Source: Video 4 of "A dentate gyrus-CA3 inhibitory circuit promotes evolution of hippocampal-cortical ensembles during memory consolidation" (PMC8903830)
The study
The authors use a virus in the dentate gyrus of adult male mice to alter an inhibitory circuit between dentate gyrus and CA3, then record neurons in hippocampal CA1 or anterior cingulate cortex during contextual fear conditioning and later recall.

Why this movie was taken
It is an example of the raw imaging data, from CA1 of a mouse given lenti-shRNA against Ablim3 in the dentate gyrus on both sides (a treatment meant to increase feed-forward inhibition onto CA3); controls got a non-target shRNA. CA1 neurons express the calcium indicator GCaMP6f under a CaMKII promoter (brighter when calcium rises), injected on one side and viewed through an implanted 1 mm GRIN lens with a head-mounted one-photon miniature microscope. Single greyscale panel, normalised signal (dF/F). It comes from a 6-min baseline recording in a familiar cage, without foot-shock. Acquired at 20 frames/s, then downsampled 4x in space and 2x in time. No clock or scale bar is visible; whether the file covers the full 6 min, and its playback speed, are unsure.

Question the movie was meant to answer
What calcium activity do CA1 neurons show during baseline recording, and how is it distributed over cells and time?

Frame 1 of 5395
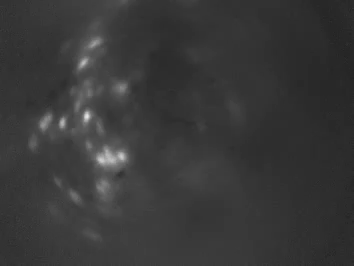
CA1 pyramidal neurons, the excitatory output cells of the hippocampus, are firing in part of this field while the mouse sits in a familiar cage. They receive CA3 input through Schaffer collaterals and entorhinal input directly, and local interneurons hold most of them silent at any moment. When a cell fires a burst, calcium enters through voltage-gated channels and GCaMP6f brightens; in other work it rises within tens of milliseconds and fades over several hundred, so brightness is a slowed trace of spiking. The Ablim3 knockdown lies two synapses upstream, in dentate granule cells, and should strengthen their mossy-fibre drive onto inhibitory neurons that restrain CA3. The recording probes what CA1 does under that altered input before any shock, though one mouse without its control cannot show the knockdown's effect.

Roughly fifteen to twenty soma-sized spots are above baseline, unequal in strength. A tight group of adjoining cells is among the brightest, while others are faint, probably weakly active, deeper or already decaying; a single frame cannot separate these. Active cells crowd one side of the field. The rest shows only diffuse haze, which may reflect uneven virus expression or focus rather than silent neurons.

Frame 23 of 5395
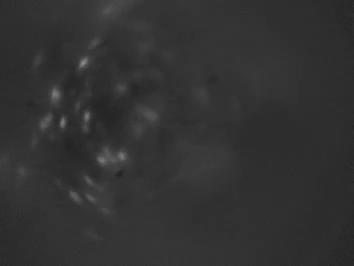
Active CA1 cells are turning over: some calcium transients decay while other neurons begin firing. The bright adjoining group fades steadily without going out, and a blurred source below it and several dimmer neighbours nearly vanish, as expected when bursts end and pumps and exchangers clear calcium. Meanwhile a neuron beside the persistently active pair brightens from near baseline and stays lit. Another appears against one already active, and two diffuse sources, probably out-of-focus cells, rise one after the other farther into the field. Slender cells near the bottom of the active region also come up.

Persistent cells hold their positions, so tissue movement does not explain this exchange. Staggered onsets suggest that separate small sets of pyramidal cells escape inhibition at different moments, although which input drives them is not visible. Haze falls along with the fading cells, so part of their dimming may be shared background. If the file's 5395 frames span the 6-min baseline, a frame is about 0.067 s and this took about 1.5 s, plausible for GCaMP6f.

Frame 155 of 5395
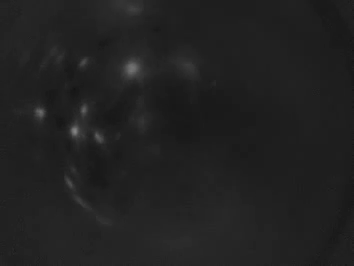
CA1 activity passes through mostly different small sets of pyramidal cells, and almost none stay active for the whole interval, about 9 s if a frame is 0.067 s. The adjoining group falls toward baseline first. One neuron then becomes the brightest in the field and takes about 1.5 s to fall to half its peak, slower than many transients in this interval, so it probably kept firing. Around frames 82–109 about twenty to twenty-five somata are lit together, including neighbours along the outer margin; this broad recruitment then thins to about a dozen cells. A cell active at the start goes quiet and apparently fires again about 6 s later, suggesting that some neurons are reused.

A lone neuron in the quiet region also fires, showing a ring-like soma with branching processes. The processes are visible for only about a second, while the soma takes about 4 s to return to baseline; thin processes probably clear calcium sooner, or sink into background first. That patch therefore contains an in-focus, expressing cell, so poor expression or focus cannot explain all its silence. The "slender" cells noted earlier are probably round somata stretched by off-axis lens aberration, which is known for GRIN lenses [PMC12048154].

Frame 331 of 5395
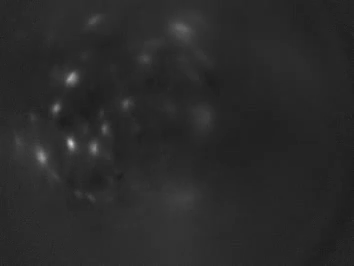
CA1 firing drops to a low point and recovers, so the number of visibly active cells changes as well as their identity. For the first 3–4 s (at 0.067 s per frame) about twenty somata are lit. By about 7 s the upper cells have faded and a tight lower group of about five neurons is nearly all that remains, one of them strong. Activity then returns in the upper-outer region, and in the last half-second many cells rise together, none of the brighter ones having been active at the start.

The near-simultaneous final onset suggests shared excitation or a common release from inhibition. The lull is harder to read: as it develops, the whole active side darkens while the far side and the lens rim brighten, the mark of brain movement or defocus. The lower group stays sharp through it, so focus is not lost everywhere, but part of the fall is probably optical. A dip in shared drive or a rise in inhibition could supply the rest, and behaviour is not shown. The far side shows no sharp somata. The lull cannot be assigned to the Ablim3 knockdown.

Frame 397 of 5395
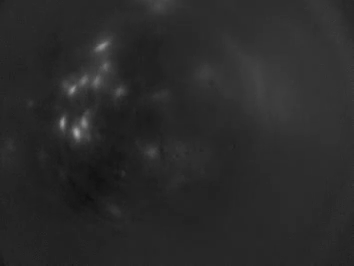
CA1 hands its activity from a scattered set of pyramidal cells to a compact group of neighbours, within about 4.5 s if a frame is 0.067 s. The earlier neurons dim together, most losing half their signal in under a second, which is what GCaMP6f would do if their bursts simply ended at about the same time; continued firing is not needed. As they fade, one neuron among them flares and is dim again about a second later. Then a cluster of roughly eight to ten somata rises together over about a second and is at its brightest at the end.

The fading cells keep their positions while new ones rise beside them, so this is exchange between neurons rather than displacement of the tissue. No clearly active cell of the first set belongs to the second. Near-synchronous onset among neighbours suggests shared excitation or a common release from inhibition, but light scattered between packed cells exaggerates their synchrony. The far side gains only a broad glow, perhaps out-of-focus cells or neuropil.

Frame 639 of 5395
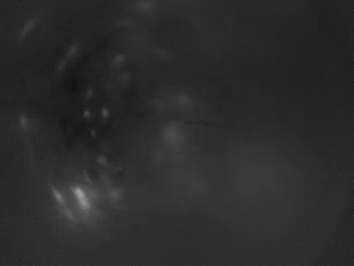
CA1 keeps rotating its firing among small sets of pyramidal cells, and over about 16 s (if a frame is 0.067 s) the sets come from almost every part of the active side. The compact group halves within a second as other neurons scattered around it come up. A lower pair and cells near the outer margin dominate next, then a tight cluster farther in, then a dispersed set, then an inner arc of neighbours. Activity weakens before a lower-margin group becomes strongest, its halo suggesting additional cells out of focus.

The active site jumps back and forth, so this does not look like a wave spreading from cell to neighbour. More likely, changing CA3 and entorhinal input selects different cells while inhibition silences the rest. In other work CA1 place cells turn over as a mouse moves, but its position here is unknown. Marginal cells slant oppositely above and below, supporting lens distortion rather than slender somata. The cluster about 7 s in matches one active late in frames 23–155, cell for cell in several positions, so some groups are probably called up again.

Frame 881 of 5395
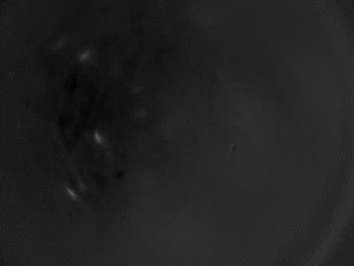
CA1 firing swells and then thins, leaving only a few strongly active pyramidal cells after about 16 s (if a frame is 0.067 s). About 2.5 s in, some twenty somata across the active side are lit together. Shared excitation or brief relief from inhibition could recruit so many, but vessel-like lines and streaks sharpen in the same moment, so movement or refocusing probably adds to the rise.

The lone neuron of the otherwise quiet region fires again, with the same soma and radiating processes in the same place as its flare before frame 155, so this is one rarely active cell recruited a second time. Its processes again vanish within about a second while the soma stays bright for 2–3 s and reaches baseline after about 7 s, longer than its first transient, so it probably kept firing.

Activity then moves to upper and inner cells, next to a chain of neighbours, then to one compact blurred group. A sharp cell lit at the end sits where one in that chain was active about 5 s before, so reuse is plausible, though scatter from the blurred group may have hidden continuous firing.

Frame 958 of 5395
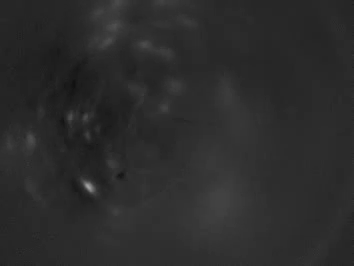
CA1 goes from sparse firing to broad recruitment within about 5 s (if a frame is 0.067 s), with neighbouring pyramidal cells taking turns along the way. The few cells active at the start fade in the first second or so, when the active side is dark against a bright far side and rim, so this low point is partly movement or defocus. One neuron beside a faded cell then becomes the brightest in the inner group, stays lit for over half a second and dims as an adjoining soma comes up. Two more appear beside them, making a small cluster. At the lower margin, three closely spaced somata dominate in succession, the last being the strongest in the field at the end.

Such exchange between near neighbours suggests that adjacent cells receive different inputs or differ in excitability, rather than firing as one unit. In the final second many blurred sources also rise in the upper and inner region, as shared drive or reduced inhibition could produce. The far-side haze brightens with them, however, so out-of-focus fluorescence or a focus shift may inflate this recruitment.

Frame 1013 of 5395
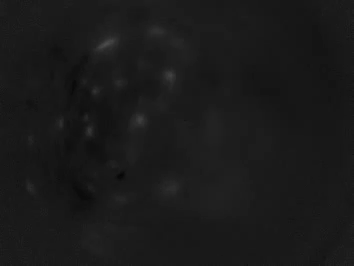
CA1 firing passes from the strong lower-margin cell to a string of pyramidal cells along the outer side, then weakens and spreads inward, within about 4 s (if a frame is 0.067 s). The lower-margin cell halves within about a second as the string brightens. Most cells of the string rise together, peak within a second of each other and fade to half in about another second, as single bursts would. A cell at the upper end peaks last and declines more slowly, so it probably kept firing. By the end two inner neurons are among the strongest, having risen in the last second, so inputs again seem to select different cells.

At the inner edge of the quiet side, a source with fine radiating lines brightens for about 1.5 s and leaves a blurred spot. It may be a deep neuron with its processes, though the lines could be vessels lit by its glow. The broad upper recruitment noted earlier fades quickly while the far-side haze persists, so the two are at least partly separate. The haze later falls too, which may exaggerate the final dimming.

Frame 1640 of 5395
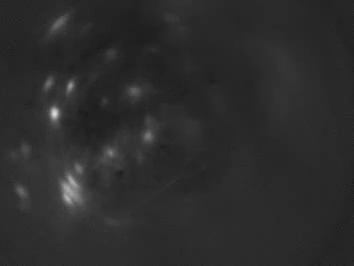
CA1 passes through two strong recruitments separated by a near-silent spell, over about 42 s if a frame is 0.067 s. About 7 s in, pyramidal cells along an outer arc are strongly active together. Some 7 s later firing is concentrated in a compact inner group, then scattered weakly, and from about 26 to 28 s only two to four clear somata remain. Activity then rebuilds, ending with one very bright outer neuron, a tight patch of several lower-margin somata and about ten others.

Movement or defocus probably contributes as the lull develops, because the active side darkens while the far side and rim brighten. That mark has gone before firing reaches its minimum, and the few cells then lit are sharp, so this lull is probably real quiet. Rebuilding argues against lasting fluorescence loss; varying CA3 or entorhinal drive against inhibition could explain the cycle. A cluster seen during the rebuilding matches one active about 70 s earlier, between frames 397 and 639, which favours repeated recruitment of some cells. Raised background probably inflates the final recruitment, and the far side still shows diffuse signal without sharp somata.

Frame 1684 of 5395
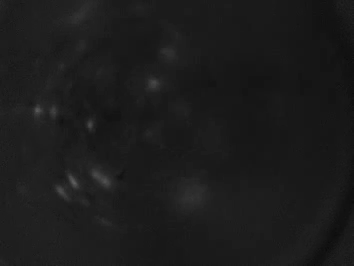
CA1's broad recruitment winds down over about 3 s (if a frame is 0.067 s), but not as one switch-off. The very bright outer neuron takes about 1.5 s to halve, somewhat longer than most cells in this recording (about 1 s), and an inner neuron does much the same, so both may have kept firing at falling rates. Other cells halve in about a second, as ended bursts would. In the lower-margin patch, one soma instead strengthens at first, stays strong briefly and then declines, while an adjoining cell peaks slightly later. These close neighbours therefore have separate time courses, although scattered light blends them.

New neurons join during the decline. One between the outer and inner cells appears by about 1.5–2 s and persists, weakening. Later come a cell near the lower-margin patch, then another beside the faded outer neuron and one farther inward. A broad source deeper in the field builds over 1–2 s, probably from out-of-focus cells. Drive or inhibition thus seems to shift unevenly across cells. Background falls and the lens rim reappears, so a focus change may exaggerate the overall dimming.

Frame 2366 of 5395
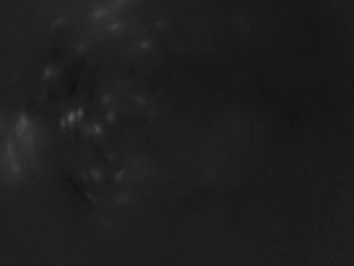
CA1 keeps exchanging its active pyramidal cells for about 45 s (at 0.067 s per frame). After the recruitment ends, activity dips to a handful of cells for a second or two. An inner cluster follows, then two upper-outer neighbours with one strong lower-margin neuron, then a broad recruitment of some twenty-five somata about 22 s in. Strong lower-outer marginal cells lead about 4 s later, then an upper inner group, then a lower-margin pair. About 41 s in, an outer set lights up, and finally a chain of three adjoining cells leads a broad but weak set of a dozen or more.

The outer set repeats an earlier assembly: about nine cells occupy the same positions as a set active near frame 1063, some 83 s before. Another set, about 32 s in, repeats the compact group of frame 397. Repeated co-activation suggests a recurring input, such as a place or behaviour revisited, although behaviour is unseen.

The broad deep source fades over roughly 10 s, too long for one transient, suggesting sustained firing or slow focus drift. A glow at the outer edge comes and goes, probably from out-of-focus cells or neuropil. The far side shows no sharp somata.

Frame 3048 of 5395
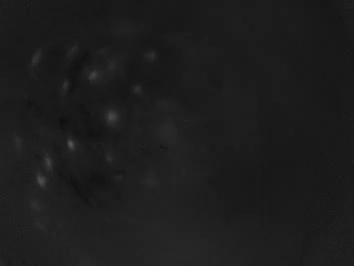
CA1 keeps redistributing its firing for about 45 s (at 0.067 s per frame), and its local groups of pyramidal cells take strong turns without any set dominating throughout. The chain of three and the outer-edge glow are gone by about 7 s, leaving a weak, scattered set.

At about 8 s a neuron bordering the quiet region then becomes one of the brightest in the field, with a star-like set of radiating processes. It lies well apart from the lone cell that flared before frames 155 and 881, so it is a second isolated neuron. Its processes fade within about a second, while its soma takes about 5 s to return to baseline, as in the first cell. It may be a displaced pyramidal cell or, if the promoter leaks, an interneuron.

Elongated lower-margin somata form a strong line by 15–17 s, several of them in the positions of the patch active near 1657, so these cells are reused. At 23 s firing is concentrated in an upper-outer group and an inner cluster, at 30 s back at the lower margin, and then in a looser inner set. About ten dispersed neurons are active at the end. A bright lens rim at 23 s suggests that movement or defocus exaggerates that recruitment.

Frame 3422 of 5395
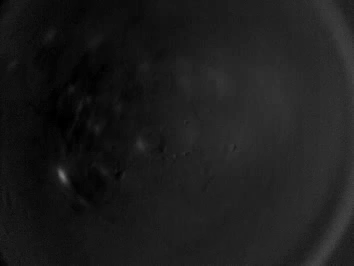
CA1 goes through another cycle of recruitment and decline in about 25 s (if a frame is 0.067 s). The dispersed set gives way within 4 s to one dominant outer neuron and a weaker lower-margin cell. By about 8 s a tight lower-margin cluster is strongest, with outer and inner cells active too. This is largely the assembly of frames 1640–1684: about eight cells occupy the same positions some 100 s later. Widely separated cells returning together suggests a recurring input rather than chance neighbours, as place cells do when a mouse revisits a location in other work, although position is unseen here.

Around 12–13 s some fifteen to twenty somata are lit together, including an inner arc, and a glow again surrounds cells at the outer edge. Sharp somata inside it favour local firing with out-of-focus neighbours or neuropil over defocus alone. By 16 s the glow is gone and a short marginal chain leads, then a lower-margin set, a trio farther up, and finally one strong neuron with faint companions. From about 18 s the rim is bright and the active side darker than the rest, so movement or defocus probably deepens this lull. The far side shows passing diffuse glows, but no somata.

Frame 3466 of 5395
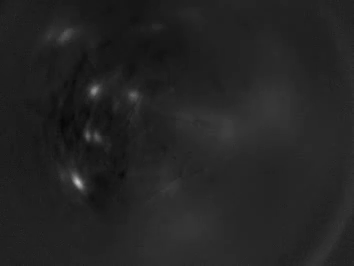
CA1 emerges from the lull as a few pyramidal cells resume firing in sequence over about 3 s (if a frame is 0.067 s). The dominant lower-margin neuron fades gradually, while two adjoining inner somata rise together from baseline after about the first second, peak about a second later and are falling by the end. That rise and fall is what a single burst produces here, so repeated firing is not needed. Beside the fading marginal neuron, a neighbour strengthens and becomes brightest at the end. Both are visible together during the handover, so this is exchange between cells rather than displacement. Two upper inner somata and an upper-outer pair come up mostly in the last second.

The inner pair appears sharply while the rim is still bright and the active side still dark, so the cells are in focus and the recovery is neuronal firing, probably from renewed excitatory drive or locally released inhibition. A blurred source inward of the margin lasts over 2 s; it lies where the source with fine radiating lines brightened before frame 1013, so it is probably the same deep cell or cells active again. The far side gains diffuse glow without sharp somata.

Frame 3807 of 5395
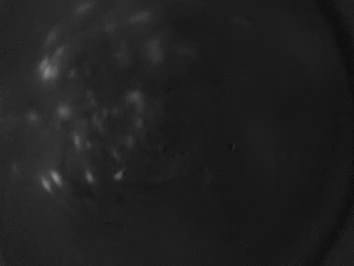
CA1 hands firing through several small sets of pyramidal cells and then recruits some twenty or more across the active side, within about 23 s (if a frame is 0.067 s). The earlier inner and lower-margin cells give way to an outer chain, then a scattered set, then three strong lower-margin somata. Inner cells follow, and by about 19 s one outer neuron leads. An upper-outer cluster and three lower-margin somata are strongest at the end. About sixteen of these final cells sit where cells were active together near frame 1747, more than two minutes earlier, so this is largely a returning assembly; broader excitation or weaker inhibition could have recruited it. A small angular source at the inner end of the lower-margin row is probably not a cell: it has brightened slowly over several seconds and was a fixed dark mark earlier.

At about 11 s the lone neuron of the quiet region fires again, in the place where it flared before frames 155 and 881. Its processes are visible for about a second and its soma is a faint spot by 15 s. Three isolated events in one position confirm a single, rarely active cell. It may be a displaced pyramidal cell or, if the promoter leaks, an interneuron.

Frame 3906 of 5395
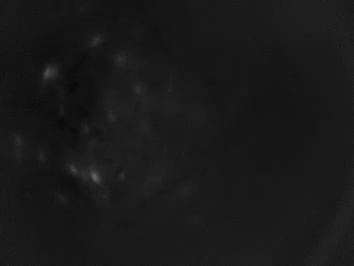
CA1's broad recruitment breaks into successive local sets of pyramidal cells and thins to about four clear somata within about 7 s (if a frame is 0.067 s). By about a second in, the upper-outer cluster has dimmed and two somata just below it are strongest. One of them takes nearly 2 s to halve, longer than most cells here, so it probably kept firing at a falling rate; the other decays faster. By 2 s other lower-outer neurons have replaced the marginal pair, and inner cells peak briefly near 4.5 s.

An upper-outer neuron then brightens within the earlier cluster's location, peaking around 5.5 s while most other cells dim. Near the end, a lower-margin soma lights close to one active at the start. Both suggest reuse within seconds, though not proven identity in these packed groups. Rises amid the decline argue against defocus alone. Waning excitation or returning inhibition, uneven across cells, could explain it, although falling background probably deepens the dimming. The angular source is still bright in the same place for most of the interval, and the far side shows only diffuse glow.

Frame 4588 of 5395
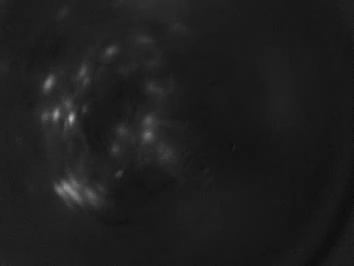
CA1 alternates between weak and strong recruitment for about 45 s (at 0.067 s per frame), with different local groups of pyramidal cells leading each rise. About 4 s in, a tight group on the outer side is strong; it is largely the compact group of frame 397, returned four minutes later. By 8 s only a blurred inner cluster remains, and by 10 s very few cells. At 15–17 s some fifteen to twenty-five somata are lit along the outer arc and lower margin, then weak, scattered cells follow. An upper-outer cluster is strong at 38 s. At the end a packed lower-margin group leads alongside an outer trio and several inner somata.

This final set repeats the lower-margin, outer and inner assembly of about frame 3160, which itself repeated that of 1640–1684, so cells spread across the field are recruited together three times in five minutes. A recurring CA3 or entorhinal input could reactivate them, and a revisited place or behaviour might supply it, although neither is visible.

The small angular source near the lower margin swings slowly between bright and dark over many seconds, far slower than the transients around it, so it is probably a fixed structure changing with movement or baseline. The far side shows no clear somata.

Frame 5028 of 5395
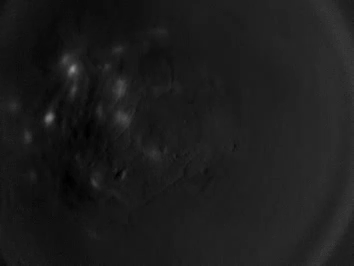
CA1 goes through further weak-to-strong swings over about 29 s (at 0.067 s per frame), each led by different pyramidal cells. By 5 s the packed lower-margin group and outer trio have largely faded, leaving one strong inner neuron. At 10 s a dispersed set is active, and by 15 s firing has gathered in a compact upper-outer cluster above a weaker lower arc. A small marginal chain near 18 s repeats cells active together near frame 4375, and by 19 s only a few faint cells remain. Activity then rebuilds within about 3 s to some twenty-five somata across the active side, and two to three seconds later only four or five sharp ones dominate. At the end an upper-outer group, one outer neuron and two blurred inner sources lead, matching in about ten positions a set from near frame 2017.

Shifting excitatory input under ongoing inhibition could select these sets, and their return suggests that some inputs recur. The bright lens rim and vessel-like edges suggest that movement or defocus shapes the final pattern.

The angular source near the lower margin turns dark, then shows paired bright and dark edges in the same place, supporting a fixed structure rather than a firing cell. The far side still shows only diffuse glow.

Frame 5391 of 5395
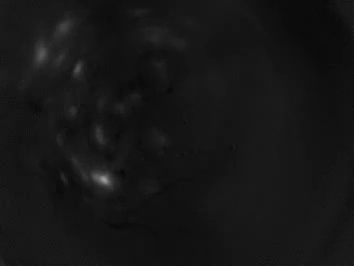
CA1 ends the recording as it began, with firing shared among changing small sets of pyramidal cells, over this last 24 s (at 0.067 s per frame). About 12 s in, the active side dims to roughly half a dozen visible cells. It darkens as the far side and rim brighten, so movement or defocus adds to this dip, but several somata remain sharp. Afterwards a string of marginal neurons and two inner cells light up, then a packed lower-outer group of neighbours is strong, and its place is taken partly by other marginal cells. At the end a lower-margin source leads with an upper-outer group, a set largely different from that of frame 1.

Through the dip the lone neuron of the quiet region is bright, firing for the fourth time in the same position, after events before frames 155, 881 and 3807. Its processes again show only at the start and its soma decays over about 4 s. It is therefore one cell, sparsely active but able to fire strongly. A faint dark mark there when it is silent probably reflects its place in the normalised baseline. Shifting excitatory drive under inhibition remains the likeliest explanation for the turnover. The angular source stays dark, supporting artefact.

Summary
CA1 pyramidal cells fire when CA3 and entorhinal excitation overcomes local inhibition. Calcium entering during bursts brightens GCaMP6f, giving a slowed record of spiking. Throughout the movie, small, changing sets of cells are active, mostly on one side of the field. At the start about fifteen to twenty-five somata are lit, and by frame 155 mostly different cells have taken over. The active set loses half its resemblance to itself in about 18 frames and almost all of it in about 70, some 1 s and 5 s if the 5395 frames span the 6-min baseline (0.067 s each). Yet sets return: the assembly of 1640–1684 comes back near 3160 and again at 4588, and the compact group of 397 near 2161 and 3952. A lone neuron in the quiet region fires four times (before 155, 881, 3807 and 5391). Visible activity also rises and falls, being low before 331, near 900, between 1013 and 1640, and before 3422. Changing excitation under continuing inhibition probably drives the turnover, but neither input nor behaviour is visible, and movement or focus shifts deepen several lulls.

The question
The movie answers this largely. CA1 neurons show sparse calcium transients, most of them halving in about 1 s: usually about ten to twenty somata are visibly active, out of roughly three hundred positions that light up at some time. Most positions with detected events fire repeatedly, a typical one about four times, at intervals of tens of seconds. Frames 1, 639, 1684, 3466 and 5391 show different sets. Activity is concentrated on one side; the other shows diffuse glow and one sharp neuron (before 155, 881, 3807 and 5391), with a second neuron at its border near 2500. Cells more than one or two cell widths apart are on average uncorrelated, although particular scattered cells return together. Weak signals, overlap and brain movement make these numbers approximate. One mouse without its matched comparison cannot show a knockdown effect.

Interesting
1. Assemblies recur. Widely spaced cells active together at 1640–1684 are active together again near 3160 and 4588, and others repeat (1063 and 2305; 388 and 3952; 1747 and 3807). Such repeats are more than twice as common as when each cell's record is shifted in time independently, and successive cells tend to return in the same order. The mouse may be revisiting places or behaviours. I am confident of the recurrence, not its cause. Tracking position alongside motion-corrected traces would test it.

2. Lulls and surges may be less shared than they look. For well-separated cells, the spread in the number active is no greater than independent firing would give, though mild shared changes would escape this test. The lulls before 331 and 3422 coincide with darkening of the active side and brightening of the rim, so movement or defocus contributes; that between 1013 and 1640 outlasts this change and is probably real. I am moderately sure. A calcium-insensitive reference fluorophore and running-speed records would separate these causes.

3. Two isolated neurons with radiating processes fire rarely: one in the quiet region four times, the other beside it once, near 2500. In both, processes dim within about a second while the soma lasts several, perhaps because thin processes clear calcium faster. They may be displaced pyramidal cells or, if the promoter leaks, interneurons; type is a guess. Registering the field to histology with interneuron markers would identify them.

